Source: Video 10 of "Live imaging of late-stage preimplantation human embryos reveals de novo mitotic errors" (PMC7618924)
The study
The authors electroporate mRNA into donated human embryos at the blastocyst stage to label nuclear DNA, film them by light-sheet microscopy for up to 46 h, and follow individual nuclei through divisions and over time.

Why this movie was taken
It is part of the cell-tracking work on where labelled cells sit in the blastocyst. It opens with a title card, then shows a 3D view of one human blastocyst. Red is H2B-mCherry, a histone fusion that marks chromatin; labelling is mosaic, so not every cell is red. Green spots mark the nucleus chosen for following and any descendants. Grey spots are not explained; they probably mark other detected nuclei. Arrows mark final positions of the followed cells. The embryo is probably the paper's human embryo 1, filmed from about 5.5 to 6.5 days after fertilization. Images were taken every 15 min; the printed clock does not appear to show real time. Scale bar 30 µm.

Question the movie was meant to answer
Where in the blastocyst are the followed nucleus and any descendants over time, and does their position change?

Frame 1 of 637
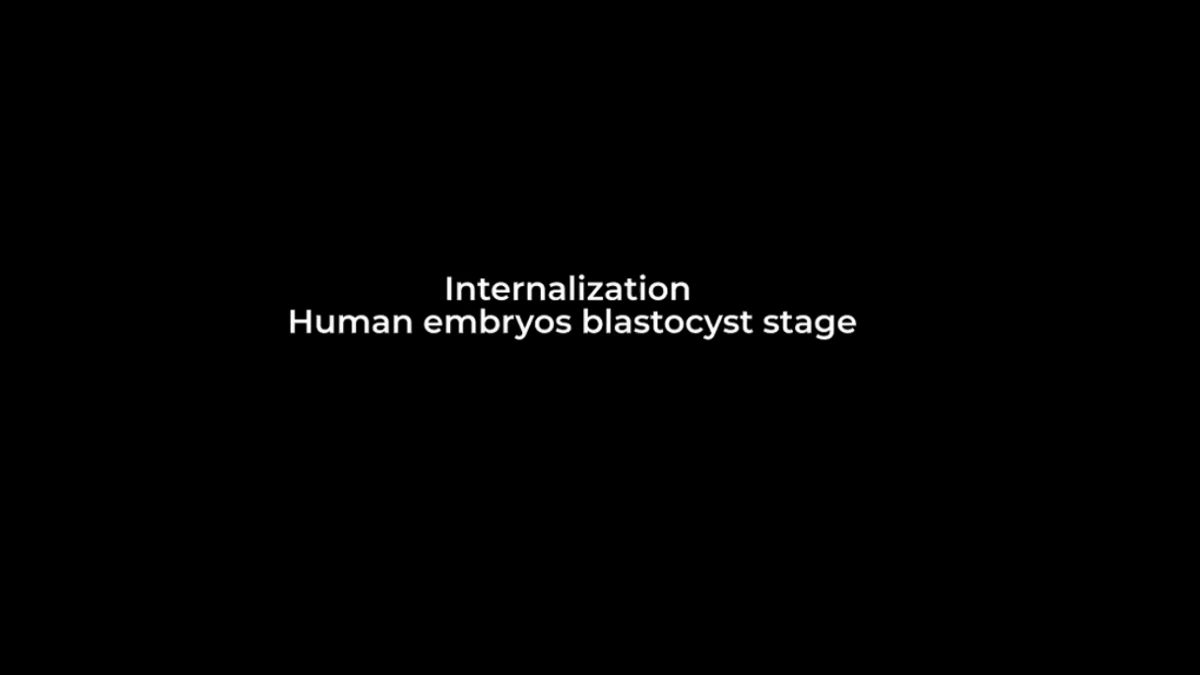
The human blastocyst is a fluid-filled ball of cells about to implant. Its outer wall, the trophectoderm, is a polarized epithelium whose tight junctions seal it and whose ion pumping draws water into the central cavity; this layer goes on to form placenta. Against one side of the wall sits the inner cell mass, which separates into epiblast, the source of the fetus, and hypoblast, which contributes to the yolk sac. In mouse embryos, cells reach the inside mainly before the cavity is large, by oriented division or by apical constriction and loss of polarity. Whether human outer cells still move inward this late is less settled, although isolated human trophectoderm cells are known to keep some plasticity.

H2B-mCherry should show the chromatin of the labelled cells, so a nucleus can be followed through mitosis and its daughters placed at the surface or inside. It reports position, not fate, polarity or cell borders, and mosaic labelling leaves some neighbours unseen.

No embryo is visible yet: the title card names "Internalization" at the blastocyst stage, which is the authors' reading of what follows. The starting position of the followed cell, and any inward move, remain to be shown.

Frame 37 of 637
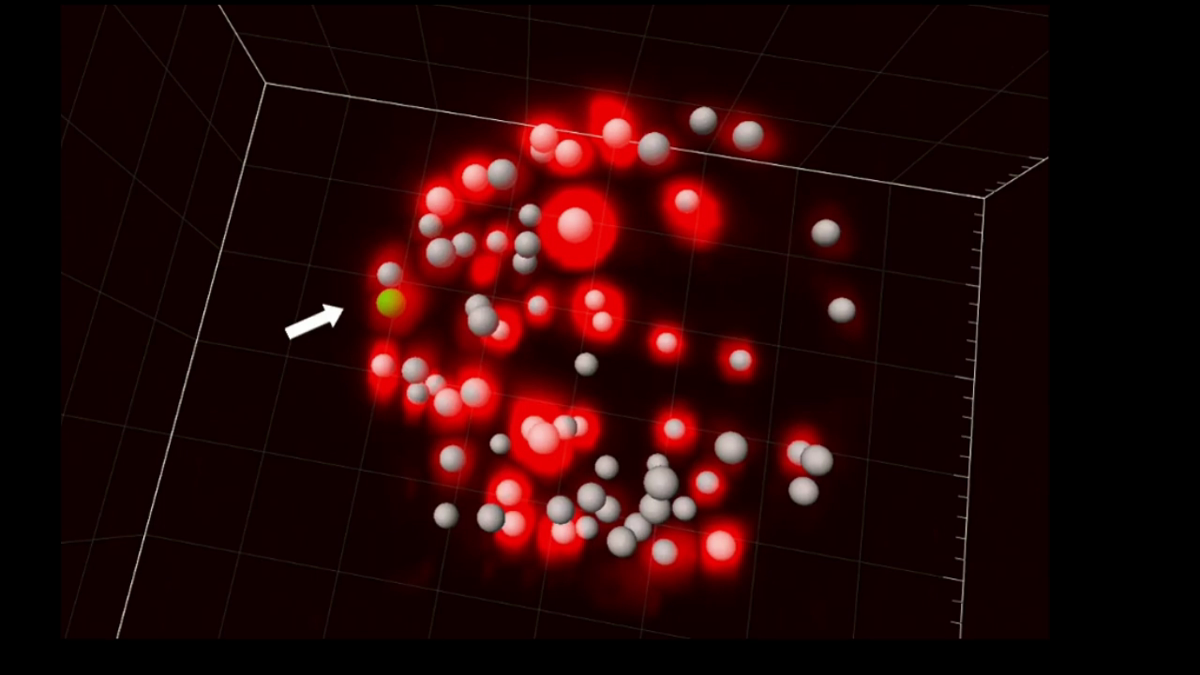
The blastocyst is now in view, and the followed cell starts at its periphery: its nucleus lies on the outermost rim, close beside another marked nucleus and with none beyond it. That position fits a trophectoderm cell, though depth is compressed in this view and neither polarity nor junctions are labelled. Its H2B-mCherry is fairly dim and the spot covers it, so its cell-cycle stage cannot be read. The nearby nucleus could be a sister or simply a neighbour.

Nearly 70 nuclei are marked, plausible for a human blastocyst around day 5.5. They are sparse on the side opposite the followed cell, probably where stretched trophectoderm surrounds the cavity, and crowded in a few places; one crowd may be the inner cell mass, but overlap prevents a firm assignment. Chromatin brightness differs greatly between cells, probably because they received or translated different amounts of mRNA, so the largest glows need not be larger nuclei. No inward movement is shown yet.

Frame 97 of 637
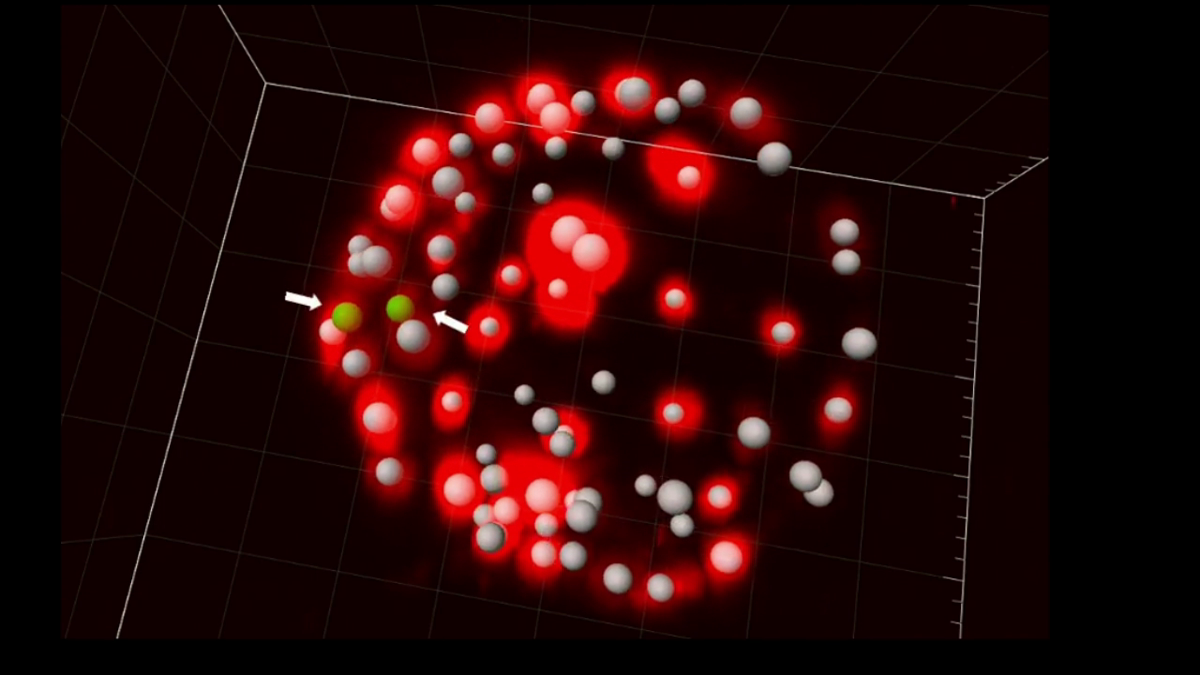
The followed cell has divided, and its two daughters have ended up at different depths. It stayed at the rim while its H2B-mCherry signal brightened, probably as chromatin condensed for mitosis. Both daughters then appeared at the periphery and separated along the surface for two time points. At the next one, one daughter had moved inward by about 14 µm, little more than a nuclear width, and she stayed inside for the rest of the sequence; her sister stayed near the edge. If these are consecutive 15-minute images, the daughter left the rim 15-30 minutes after birth, within a single interval.

That order suggests internalization after division, rather than a spindle that placed one daughter inside directly. Probably the inner daughter lost its outer surface, through apical constriction or squeezing by neighbours, as proposed in mouse embryos. Membrane, myosin and polarity are unlabelled, and a projected 3D view could hide a depth difference at birth or a tracking mistake.

The blastocyst also widens by nearly 10% in projected diameter, probably as trophectoderm pumps fluid into the cavity. Outward rim movement adds little to the inward step, which was abrupt. The inner daughter's fate remains unknown.

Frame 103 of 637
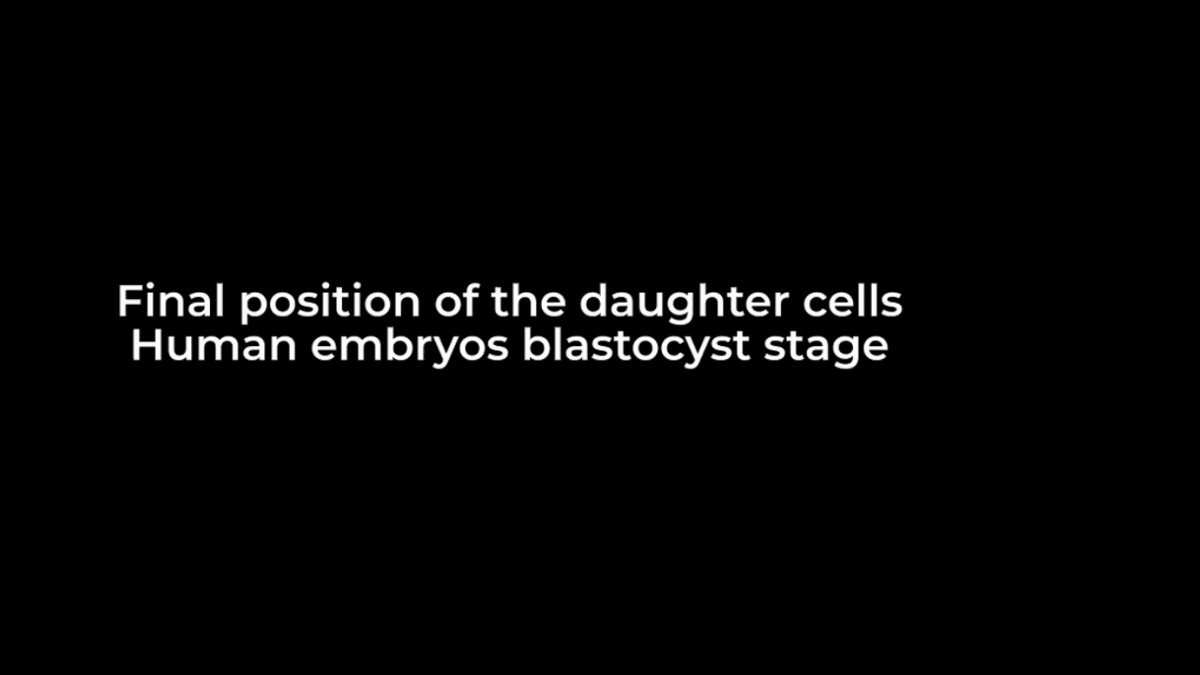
The embryo has reached its last time point, and the card's words "daughter cells" confirm that the authors read the pair as sisters. By then the inner daughter had stayed inside for five successive time points, about an hour if these are consecutive 15-minute images, while the nuclei around her kept shifting and the blastocyst widened slightly. Her inward place was therefore not a brief excursion. The complete stillness just before the card is only one time point held on screen and says nothing about the cells.

The last time point leaves one daughter near the rim, beside other peripheral nuclei, and her sister about a nuclear width or two further in. The card now promises their final positions. What remains open is depth: the inner-looking daughter could still lie in the trophectoderm on the near or far face of the embryo. Views from other angles would test this, though not her polarity or fate.

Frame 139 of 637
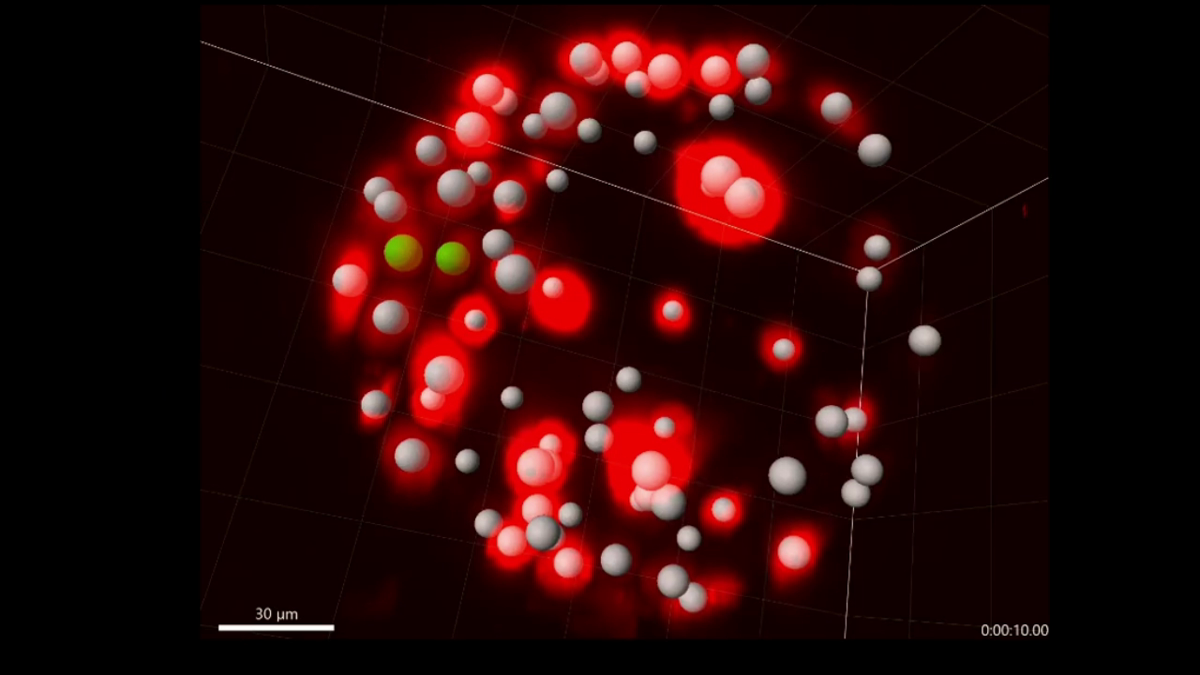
The embryo probably has not moved on in time: after the card promising final positions, the blastocyst returns as what is most likely the held end point, so I read this as a map of where the sisters ended up, not as new migration. The daughters remain close together, roughly 13 µm apart centre to centre in projection, little more than a nuclear width. Such proximity is what you would expect if one sister shifted locally after division rather than migrating across the embryo.

The inner daughter has its sister on its outward side and two other marked nuclei on its inward side, which fits a multilayered region such as the edge of the inner cell mass. Nuclei of the near or far trophectoderm wall could produce the same overlap, however. The outer daughter is also not the outermost nucleus here, since another H2B-mCherry-labelled nucleus lies beyond it, so its place at the surface is not secure either.

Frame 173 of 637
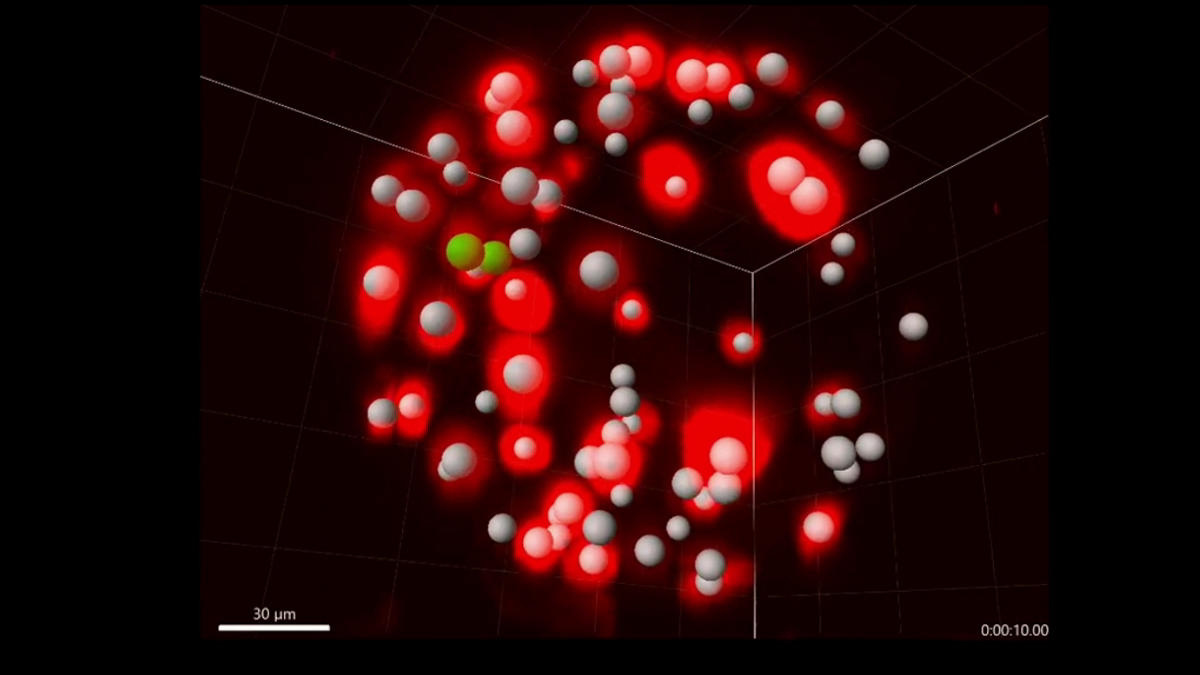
The embryo is still held at its end point: the view is turning around it, with the clock fixed and nuclei sweeping by depth, the larger near ones one way and the smaller far ones the other. The sisters' apparent gap shrinks from about 13 to 8 µm, but this is changing perspective, not cells drawing together.

The outer daughter sweeps further than its sister, so it lies closer to the near face. Its sister sits deeper, probably by more than a nuclear width, and does not travel with the far-wall nuclei. That argues against placement in the far trophectoderm and strengthens the case for internalization.

This corrects my last note: 13 µm was only a minimum separation, and one of the two "inward" neighbours was a near-face nucleus overlapping in projection. The nucleus beyond the outer daughter also lies deeper, so that daughter may still face the surface. Contact with the outside remains untested, since membranes and polarity are unlabelled.

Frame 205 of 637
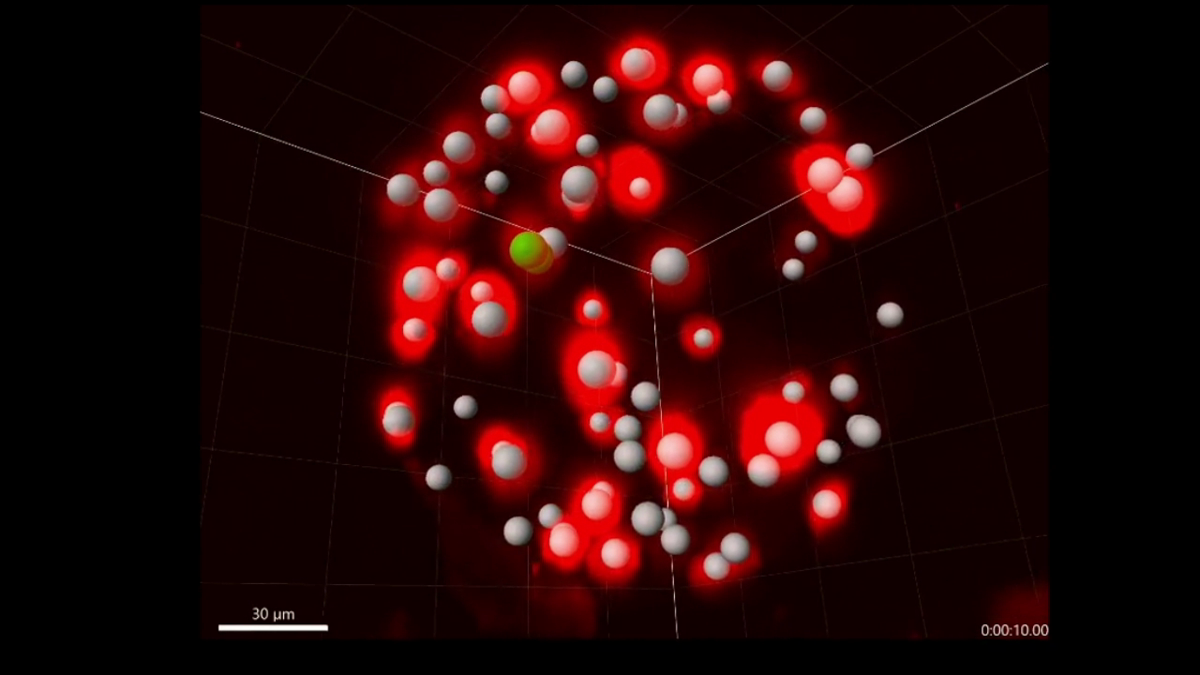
The embryo is still held at its last time point, so the sisters' near-complete overlap is a new viewing angle, not cells coming together. The view now looks almost straight down the line joining them, with the outer daughter in front of the inner one. The outer daughter has swept almost as far as the nearest nuclei, the inner one about two-thirds as far, which suggests roughly 17 µm between them in depth, one to two nuclear widths.

If the outer daughter lies on the near wall, this axis runs mainly inward rather than along the epithelium, as expected if one sister left the surface layer. Another marked nucleus beside them shifts still less, so it lies deeper. Three nuclei at successive depths fit a multilayered region, possibly inner cell mass beneath polar trophectoderm, better than a single-layered wall. Nuclear positions alone cannot show whether the inner daughter lost its outer surface or joined that lineage.

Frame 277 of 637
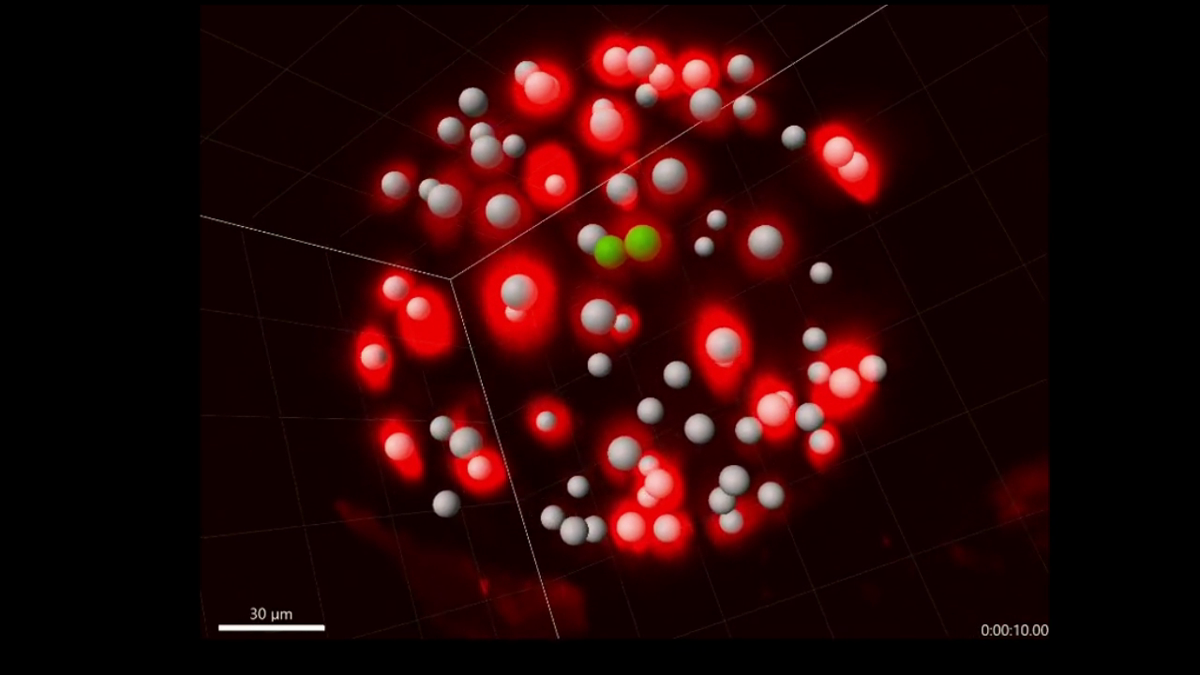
The embryo is still held at its last time point, so the sisters parting to about 10 µm in projection after nearly eclipsing each other is only the view turning past their shared axis. The outer daughter sweeps as far as the near-wall nuclei around it, supporting a place in the surface layer. Its sister sweeps about 60% as far, less than those surface neighbours but in the same direction. It therefore sits beneath the near wall, well short of the embryo's centre, which fits a short inward displacement rather than passage across the cavity.

The third nucleus beside them sweeps less still, as does another a little further along the wall. The inner daughter thus has company at depth, strengthening the case for a multilayered region, probably the inner cell mass under polar trophectoderm. A wall folded inward could stack nuclei similarly, and an inner nucleus could belong to a cell that keeps a narrow outer contact. Membrane and lineage markers would be needed to settle either.

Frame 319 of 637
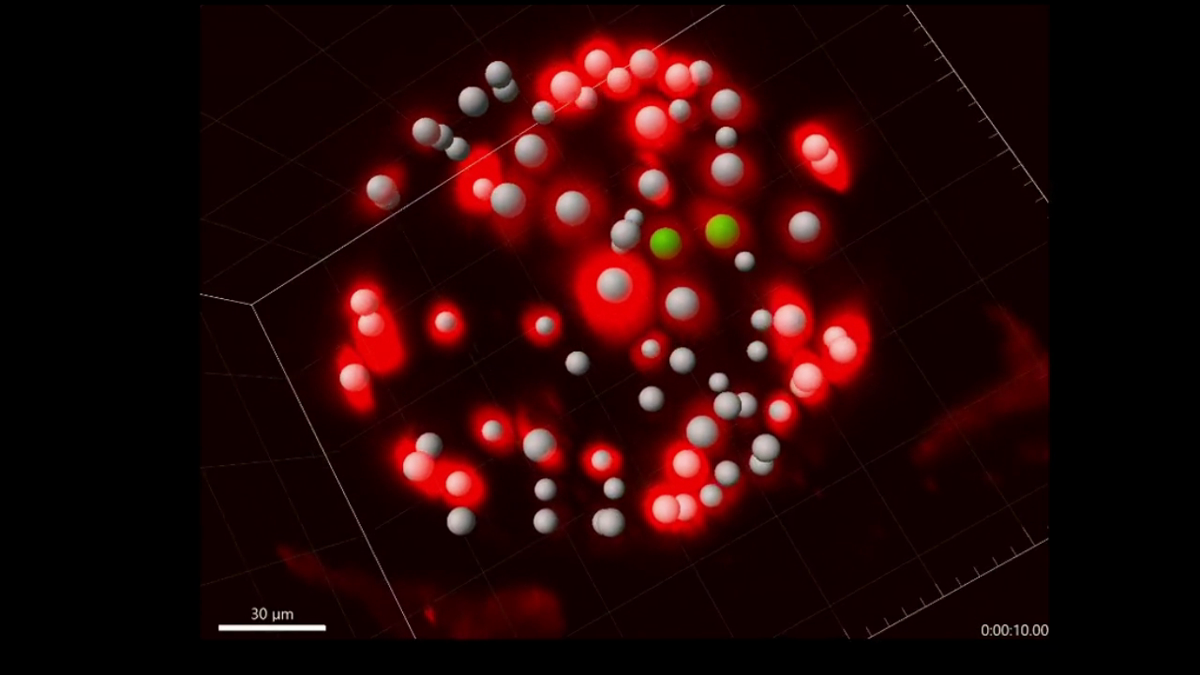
The embryo is still held at its last time point, so the sisters' widening from about 10 to 16 µm in projection is the view turning toward the side of their axis, not migration. This approaches the roughly 17 µm depth separation I inferred earlier, so the daughters really do sit at different levels. The outer one again travels with the near-wall nuclei, while its sister covers about 70% of that distance and the third nucleus about 40%.

These three nuclei now appear as a row running inward from the surface, as expected if the inner daughter lies just beneath the trophectoderm with another cell deeper still. The small nuclei passing behind them belong to the far wall.

The outer daughter has a visible H2B-mCherry halo; its sister's is fainter. Sisters should inherit similar amounts of the histone, so scattering through overlying tissue or the marker covering the signal probably explains this, though a tracking mistake remains possible.

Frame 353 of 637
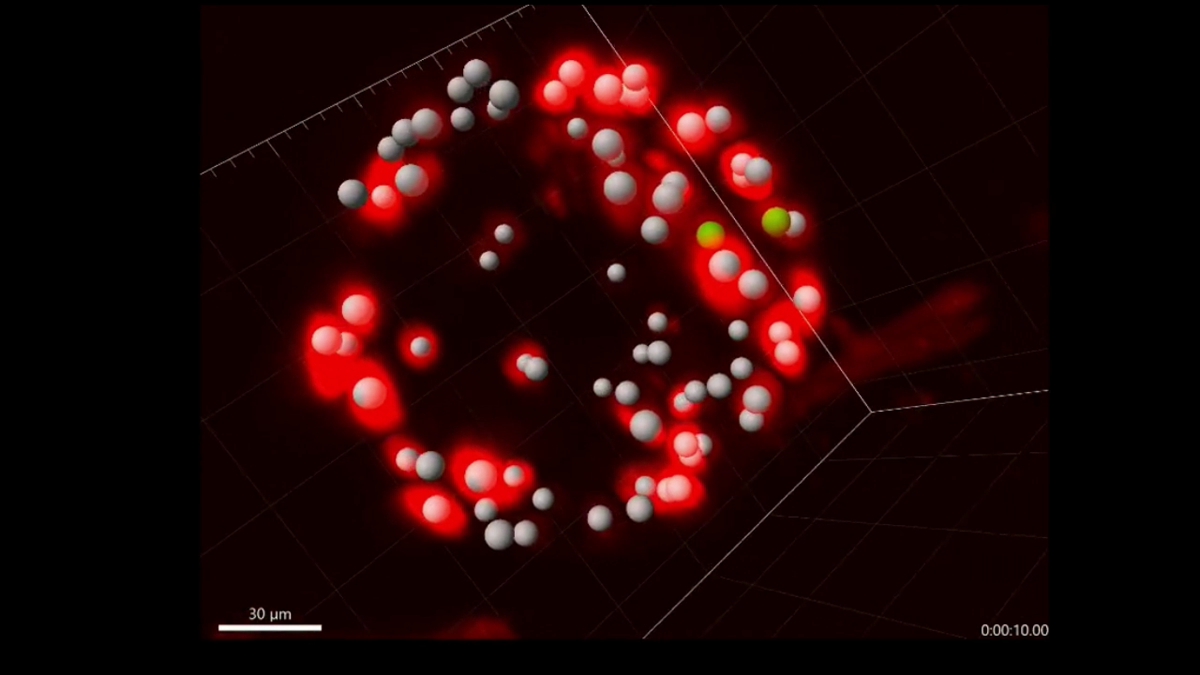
The embryo is still held at its last time point, but the region holding the sisters is now turning edge-on, giving the clearest view yet of one daughter beneath the wall. The outer daughter reaches the rim, in line with a curved row of peripheral nuclei. The nucleus just beyond it is only about 5 µm away in projection and barely moves, as a wall neighbour at the limb would. The inner daughter lies about 19 µm inward of her sister, close to my depth estimate, and the third nucleus about 16 µm further toward the nucleus-poor space that is probably the cavity.

One sister in the surface layer and the other between it and a deeper cell is what internalization into an inner cell mass would produce. The inner band needs caution, though: the strongly H2B-mCherry-labelled nucleus apparently touching the inner daughter sweeps about twice as far, so it is nearer the viewer and probably belongs to the near wall. Without membrane or polarity labels, a retained outer contact remains possible.

